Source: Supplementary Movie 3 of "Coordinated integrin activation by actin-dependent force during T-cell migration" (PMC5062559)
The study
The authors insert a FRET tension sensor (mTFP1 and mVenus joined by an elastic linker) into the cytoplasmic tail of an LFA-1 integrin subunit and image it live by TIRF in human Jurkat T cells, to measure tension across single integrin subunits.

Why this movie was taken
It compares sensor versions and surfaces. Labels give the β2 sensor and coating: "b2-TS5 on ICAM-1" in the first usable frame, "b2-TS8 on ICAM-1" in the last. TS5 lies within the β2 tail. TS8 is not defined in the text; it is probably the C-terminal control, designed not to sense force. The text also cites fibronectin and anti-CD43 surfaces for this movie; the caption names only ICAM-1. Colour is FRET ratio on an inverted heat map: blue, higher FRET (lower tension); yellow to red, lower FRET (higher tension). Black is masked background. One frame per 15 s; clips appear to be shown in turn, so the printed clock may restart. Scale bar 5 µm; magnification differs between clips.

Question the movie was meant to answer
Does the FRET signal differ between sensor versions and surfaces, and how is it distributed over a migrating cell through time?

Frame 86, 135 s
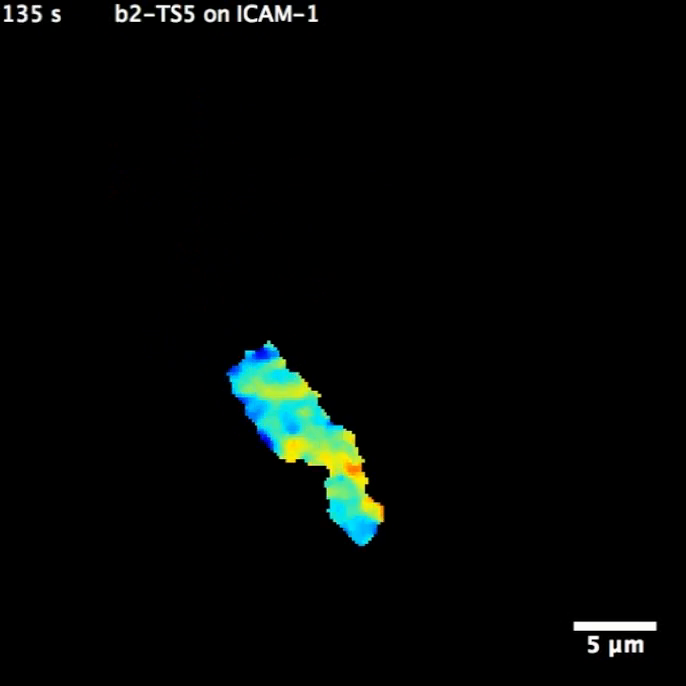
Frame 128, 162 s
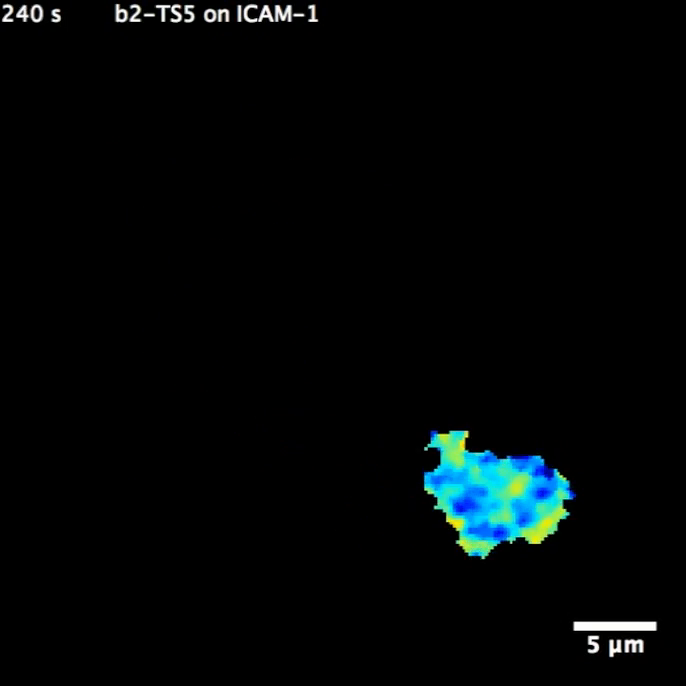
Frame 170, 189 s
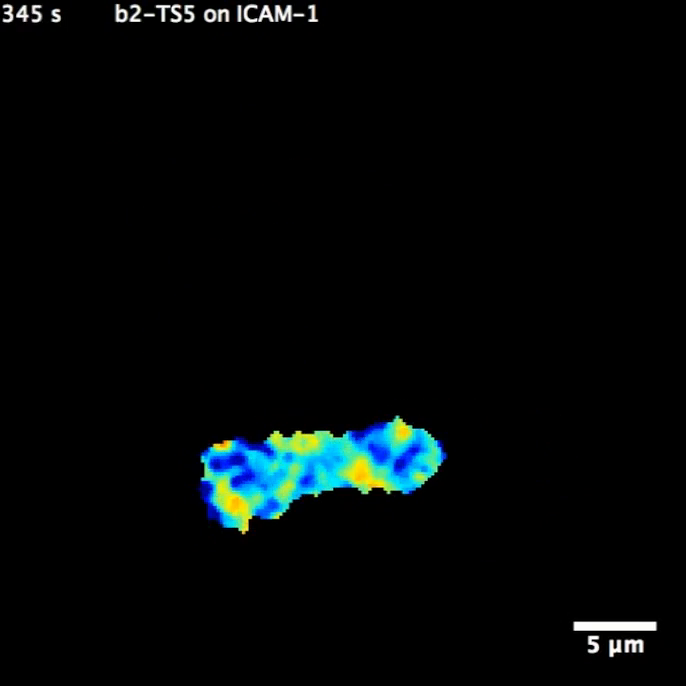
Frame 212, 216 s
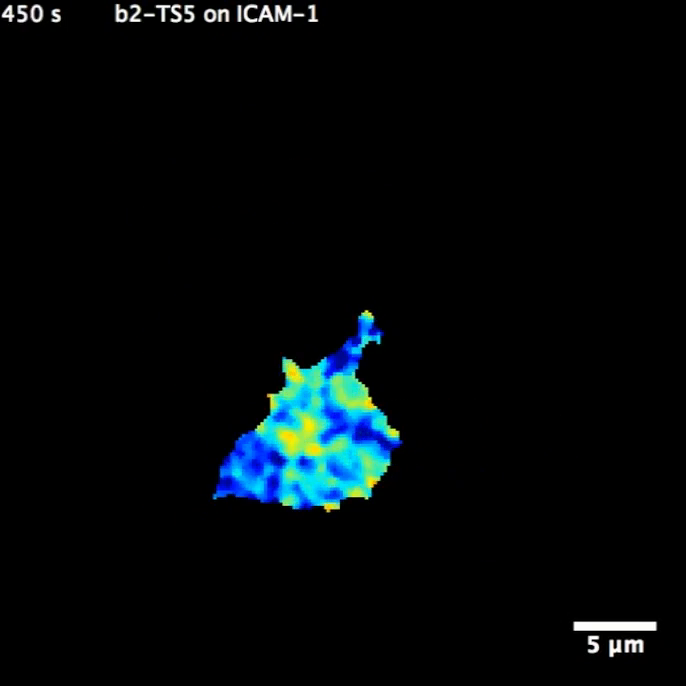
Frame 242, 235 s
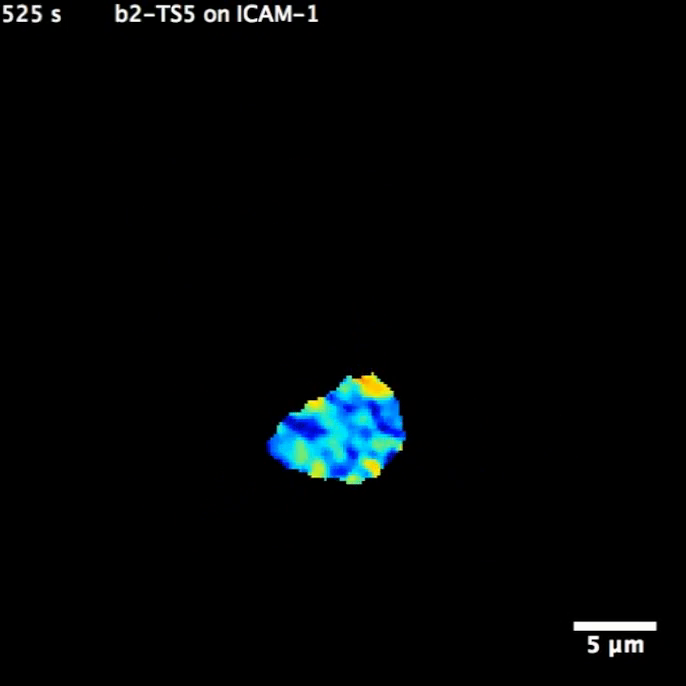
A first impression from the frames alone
A low-FRET spot may recur at one substrate position, even after the cell leaves and returns. Seen: the close-up window is fixed, so surface positions can be compared. Low FRET appears within about 1-1.5 µm of the same surface point at 150, 165 and 195 s. It is there again at 285 and 300 s, when the returning process base lands on it, and at 345 and 360 s. It recurs near the stationary flank at 495, 525 and 555 s. The cell was off this place at about 240-255 s. At 210, 330 and 390 s the match is poor or missing. Earlier notes judged patches relative to the cell and concluded that they reshuffle, so a surface-fixed component would have been missed. Inference: a patch of dense or well-tethered ICAM-1 could repeatedly load β2 and guide where the cell anchors. A fixed speck, uneven background or camera pattern would look the same. By-eye matching in a patchy cell invites selection bias.

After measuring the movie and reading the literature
Returning "tension spot" may be an imaging pattern
In one crawling T cell, a spot that looks like high integrin pull does tend to reappear at one place, but three of five clips with sensors or mutants that report no force also carry a faint pattern fixed to the image, so the spot cannot be read as force on the surface.

What could not be tested comes first. The raw channels, the background and any ICAM-1 image are missing, so no test here can separate a camera pattern, a speck and a ligand patch. The spot rests on one cell and one return.

The question is whether one place on ICAM-1 repeatedly gives low FRET, read as high b2-integrin tension, after a T cell leaves and returns. The recurrence is better than by-eye matching alone would suggest. The point lies above the cell mean in 14 of 14 adequately covered frames, and seven frames the reader did not list average z 1.36. Searching all positions gives p=0.007 against texture surrogates and p=0.049 when real maps are displaced. But whole early and late maps do not agree significantly (r 0.26, p=0.12), the joint probability is 0.08 once gradients and rim are removed, patch centres wander by about 0.6 um, and at 495 and 525 s the cell hardly covers the point. I call it a biased region, partly confirmed.

The force interpretation fails its available control. When cells had moved, ratio structure stayed fixed in image coordinates in 4 of 8 clips: TS5 3a, two clips of the force-blind TS8 sensor, and the F754A mutant, which the paper reports near zero force. aL-TS2 was borderline; TS3 1c, TS5 4a and F766A showed none. So it appears in 3 of 5 no-force or low-force clips and 1 of 3 force-reporting clips. Image-fixed structure therefore does not require reported force.

This does not prove that the spot itself is that pattern. Simulated fixed fields holding 5-15% of variance reach the observed two-visit peak in only 3-11% of runs and the all-frame peak in 0.7-11%. A fixed pattern plus noise and cell outline remains my best account, at about 50%; chance and geometry 25%, a real surface feature about 15%, a speck 10%. The mechanism is inference: dark and flat-field images applied to all frames, filtering, and division of dim channels could imprint it, but no common pattern was found across clips.

The paper's passages, Fig. 3 and the other figures viewed show no substrate-frame analysis. The nearest opened paper shows false structure from dim ratio division; LFA-1 force maps elsewhere are described as moving. What is left is a caution for these clips: check patches against a force-blind control in image coordinates first.

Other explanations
1) Chance, by-eye matching and neck or flank geometry (about 25%). For: a patch lies within about 1.06 um of any point at random; high-pass joint P 0.08; whole maps not significant; late frames graze the point; one cell. Against: 14 of 14 frames positive, p=0.007 and 0.049, 0 of 150 surrogates without a fixed field. The surrogates ignore cell-scale shape, so these are optimistic.
2) Real surface feature, such as dense or well-tethered ICAM-1, loading b2 (about 15%). For: recurs after departure; stronger than the generic pattern. Against: image-fixed structure in 3 of 5 no-force or low-force clips and absent in 2 of 3 force-reporting clips; no ICAM-1 image. Guidance of anchoring was not tested.
3) A local speck, autofluorescence or material left by the cell (about 10%). For: surface-fixed; LFA-1 trails are published under calpain inhibition. Untestable: background masked.
A simple low-FRET dim rim is not the cause: the pooled rim is slightly high-FRET (-0.18 z at 0-0.3 um).

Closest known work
Nearest opened: PMC8418531 (passages): dividing dim ratio channels creates false spatial structure. Same: processing-made FRET structure. Differs: edge gradients, not an image-fixed pattern.
PMC8880789 (passages): LFA-1/ICAM-1 force maps under T cells, highly dynamic, moving to the periphery. Differs: no recurring place in passages read.
PMC2994845 (passages): LFA-1 clusters left on ICAM-1 behind calpain-inhibited T cells. Differs: no force, no revisit.
PMC9188588 (not opened; abstract): pixel-to-pixel camera variation causes artefacts. Differs: sCMOS, here an EM-CCD.
PMC6154019 (not opened; abstract): T-cell clusters co-localise with patterned antibody dots. Differs: designed pattern and ligand.
PMC5062559 is the source (read in passages).
Left as new: only the measurement that 4 of 8 clips of this data set carry image-fixed ratio structure, and one unexplained stronger place in one cell.

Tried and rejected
Finding a common camera pattern across clips: inconclusive. Empty-field inspection at 240-255 s: impossible, background masked. Edge-profile correction alone leaves broad correlation (0.10-0.19 at zero offset, falling slowly at short lags), so high-pass maps were used across clips. A check zero-offset values are missing (nan) in four clips because the grid skipped zero; moved-pair values were used. TS3 1c gave small positive values in a check (0.009-0.10) but -0.010 on the a check subset, so I count it absent; its displaced mean was nan. Half-map agreement confounds cell and surface in slow cells and is not used as main evidence: TS5 3a fraction 0.000, aL-TS2 0.009, TS8 1b 0.000, TS8 3b 0.018, others >=0.066. That test's spot maximum was 0.026 in 3a and 0.067-0.54 in the other clips with overlap. Pair values share frames, so ranks are descriptive.

